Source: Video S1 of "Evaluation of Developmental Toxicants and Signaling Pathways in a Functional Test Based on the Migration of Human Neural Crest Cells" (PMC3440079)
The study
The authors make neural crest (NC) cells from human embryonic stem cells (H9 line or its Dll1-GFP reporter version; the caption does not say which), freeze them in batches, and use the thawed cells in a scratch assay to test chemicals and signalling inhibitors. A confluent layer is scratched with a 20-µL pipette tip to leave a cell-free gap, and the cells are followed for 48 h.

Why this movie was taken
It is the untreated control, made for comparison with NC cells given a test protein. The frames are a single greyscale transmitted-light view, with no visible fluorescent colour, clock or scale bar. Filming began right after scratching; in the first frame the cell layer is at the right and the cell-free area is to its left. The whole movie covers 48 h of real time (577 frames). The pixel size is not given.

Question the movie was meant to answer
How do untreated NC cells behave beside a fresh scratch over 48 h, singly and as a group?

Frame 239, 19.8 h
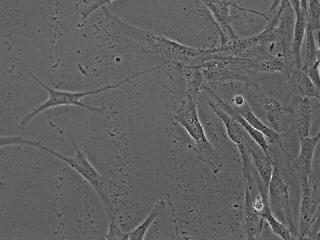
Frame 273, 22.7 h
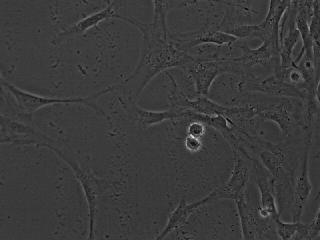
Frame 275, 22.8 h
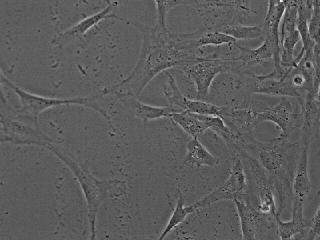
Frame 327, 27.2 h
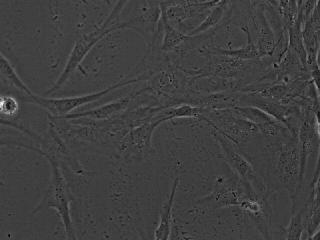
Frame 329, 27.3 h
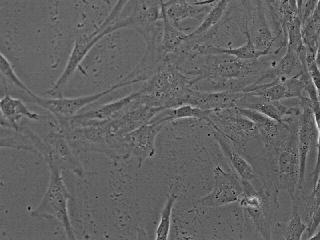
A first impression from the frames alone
A lone cell's trailing thread seems to mark where the multicellular bridge later forms. Seen: from about 16.4 to 20.5 h the second leader trails a very long, thin process back toward the layer. At about 22 to 24 h it returns along this course, and by 26.4 h aligned cells form the bridge near the same line, while much of the gap above and below is still bare. Inference: the thread, or adhesive matrix or membrane deposited along it, may guide later cells, so one pioneer sets the geometry of group closure. Established: contact guidance and migration tracks occur in other cells. The notes record the thread and the bridge but not that their positions coincide. The alternative is that the bridge forms on the shortest line between two advancing groups.

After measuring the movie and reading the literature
Stretched cell tether becomes edge of bridge
In one event, a crest cell that walked into the gap trailed a thin, stationary process back to the cell layer for about five hours, and the first bundle of cells across the gap then formed mainly just below that line; the first cell to join came by another route, so the thread looks like a lasting tether and border rather than a trail that others followed.

The test that would separate guidance from coincidence failed to do so: a straight line from leader to layer describes the later bridge about as well as the thread does. There is one thread, one bridge and one movie, and cause could not be tested.

The thread is real. As the second leader walked out at about 15-17 h, it drew a thin rear process along its own path. On its free stretch the line is darker than every control line in 76 of 76 frames from 17.0 to 23.3 h, and stays fixed on the dish until about 22.4 h, while the cell body moves on.

What follows changes the meaning. From 21.5 to 23.2 h a process and lamella from an upper layer cell spread along the thread's underside. The leader reverses at about 22.2 h and comes back some 50 px, about 37 µm. By then the leader-side part of the line has shifted in many frames, so I cannot say whether the thread became the lamella's edge or was replaced by it. Either way, I saw no empty trail waiting for followers. The bridge's upper strand consists largely of the leader and its own process, so that the two coincide is partly built in.

Agreement is one-sided. At 24-27 h texture is aligned with the thread better than nearly all random placements of the same curve, and the ground above is mostly bare. But the bridge is centred 12-31 px (9-23 µm) below it. Near the layer the thread arches away and bridge cells do not follow. The first long layer cell to reach the leader came about 50, then 20 px below the thread and met another branch.

No other movie can test this: S2 has no such leader and S3 closes as a sheet. The one other pioneer trail examined kept no lasting match, though it is a poor control.

The paper's Fig 3D shows lone cells at 19 h but skips the bridging period, and no text read mentions tethers; Figs S1 and S3 add nothing on this. Published crest work already lists links that stretch as cells separate and cells turning toward such contacts, leader-made scaffolds and, in MDCK cells, return over self-made footprints.

I keep a narrow claim: in one event a stationary tether lasted about five hours and bordered the bridge that formed. That it caused the return or the bridge is inference, and guidance of later cells by a deposited track is not supported.

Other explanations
1) Shortest line between two approaching fronts, thread incidental: the chord and a -20 deg line fit about as well, and the first joining cell came off the thread. It does not account for the lamella spreading along the thread. About 33%, and it can be true together with the tether.
2) Thread or deposited matrix/membrane as a guidance track for later cells: for it, the thread is fixed in place and a lamella spreads along it; against it, no ownerless trail was seen, the first joining cell came about 20-50 px away, and bridge cells do not follow the arch at x>150. Matrix itself is untested. About 10%.
3) Artefact (drift, scratch mark, compression): excluded for the thread; drift under 1 px, line 76 of 76 frames above all controls, substrate marks subtracted. Under 2%.

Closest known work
Nearest: PMC3367809 (opened in passages). Same: its table of published crest observations lists filopodia lengthening or shortening between two linked cells as one moves away or nearer, cells turning toward filopodial contacts, and protrusions between linked cells up to about 100 µm; in its model a path of least resistance alone does not sustain a chain. Differs: chick embryo observations and a model, short-lived contacts. Left as new here: one human cell in a scratch with a link lasting at least about 5 h that borders the later bridge.
PMC10198726 (opened in passages): leader crest cells remodel fibronectin into a scaffold for trailing cells. Same idea as the first reader's; here no matrix is visible.
PMC8257581 (opened in passages): MDCK cells deposit fibronectin/laminin footprints and return over visited ground. Same: return along own path; differs in cell type and with no persisting tether described in the passages read.
Openings only, not opened: PMC7617726 (migrasomes on retraction fibres) and PMC7477119 (migration by tethering in breast cancer cells).

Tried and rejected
Drift correction (not needed). Automatic upper-edge threshold for the bridge (medians about -5 to -21 px) was blurred by smoothing and by upper-cell texture; the bright-ridge path (6-16 px below) hopped between cells; so no exact offset is claimed. The random-curve null is beaten but weak, because the leader itself lies on the line; the chord is the fair comparison and does not separate the hypotheses. Pioneer-1 control inconclusive. My earlier wording that the leader went back 'a short way' was wrong: about 50 px. Searches on gap bridges and on tails returned little of relevance.

